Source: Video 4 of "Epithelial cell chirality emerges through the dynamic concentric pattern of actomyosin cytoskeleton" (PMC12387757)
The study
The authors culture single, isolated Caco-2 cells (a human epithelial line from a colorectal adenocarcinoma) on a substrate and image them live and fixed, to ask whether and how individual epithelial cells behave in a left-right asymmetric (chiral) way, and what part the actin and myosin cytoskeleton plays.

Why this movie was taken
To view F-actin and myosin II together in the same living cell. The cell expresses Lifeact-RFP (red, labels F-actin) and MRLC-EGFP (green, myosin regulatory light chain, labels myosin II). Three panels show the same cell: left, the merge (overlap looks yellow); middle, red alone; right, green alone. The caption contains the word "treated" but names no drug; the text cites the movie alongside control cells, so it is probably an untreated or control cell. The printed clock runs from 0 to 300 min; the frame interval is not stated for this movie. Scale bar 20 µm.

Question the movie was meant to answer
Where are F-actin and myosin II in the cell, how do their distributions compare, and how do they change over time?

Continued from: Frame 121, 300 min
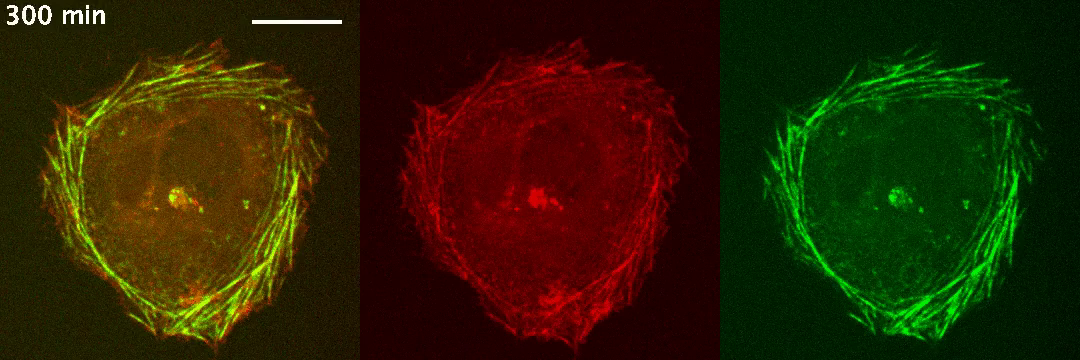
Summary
This isolated cell carries tension in a peripheral belt of actomyosin bundles, surrounded by a thin, Lifeact-rich, MRLC-poor margin that protrudes and retracts. From 0 to 30 min the lower corner advanced, with MRLC-positive fibres appearing behind the new actin; it then stalled, and its flanks advanced and retreated in turn (45–90 min). The belt was repeatedly rebuilt into corners (120 min), a four-sided pinwheel (150 min), a rounder ring (195 min) and straighter spans, probably as bundles slid, merged and turned over. Bundles kept a predominant tilt throughout, outer ends clockwise of inner ends in this view, on average about 10° from the edge and weakest along the left side.

Inside, the cytoplasm turned clockwise in phases: already clear in retrospect by 75 min, nearly paused around 105–150 min apart from a few moving spots, then resumed. The nucleus moved from the left side to above and right of the cell centre, while the perinuclear cluster passed from its right to its lower left. Central texture turned roughly 95° in all, whereas the outer belt turned no more than about 0.5° per 15 min. The interior therefore turned unevenly inside a belt that stayed in place. The tilted network may drive this, but the movie does not test cause.

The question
The movie answers where the proteins are clearly, and how they change partly. F-actin and myosin II overlap in the thick peripheral bundles in every frame. They differ at the margin, where Lifeact marks ruffles and spikes with little MRLC (0, 30 min), and in the interior, which has diffuse Lifeact and MRLC signal but few thick bundles. Both also appear in bright central spots, probably vesicles, autofluorescent granules or probe aggregates.

Over time the two channels rearrange together in the belt (compare 120, 195 and 300 min), while the common tilt persists. The movie cannot separate sliding from new assembly, because 15-min steps are too long to follow single bundles.

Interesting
1. The line from nucleus to perinuclear cluster turns roughly 130° clockwise (0, 60, 120, 195, 300 min), and a second probe-poor region, distinct from 195 min, moves clockwise beside the nucleus. If the cluster gathers at the centrosome or Golgi, the cell's internal axis may be turning. I am fairly sure of the motion, unsure of either structure's identity. Centrosome and nuclear markers, with and without microtubule depolymerisation, would test it.

2. The belt keeps its tilt without rotating, while the interior circulates. Anchored, tilted bundles might drive flow past themselves. In confined fibroblasts, radial fibres tilt and the actin then swirls, but non-keratinocyte epithelial cells stayed at a circular pattern [PMC6432717], so the mechanism here may differ. The decoupling is fairly certain, the mechanism a guess. Faster imaging with an adhesion marker, plus acute myosin inhibition or local laser cutting, would test it.

3. MRLC entered the lower protrusion after Lifeact (15–60 min). The left flank drew in onto an MRLC line by 60 min and pushed out again at 75 min as that line broke up, while the right flank retreated where MRLC-positive bundles reached the edge. Myosin arriving at new ground may pull it back unless adhesions hold. Confidence is low, from one protrusion. Many protrusions imaged with MRLC and paxillin could show whether adhesion maturation predicts survival.

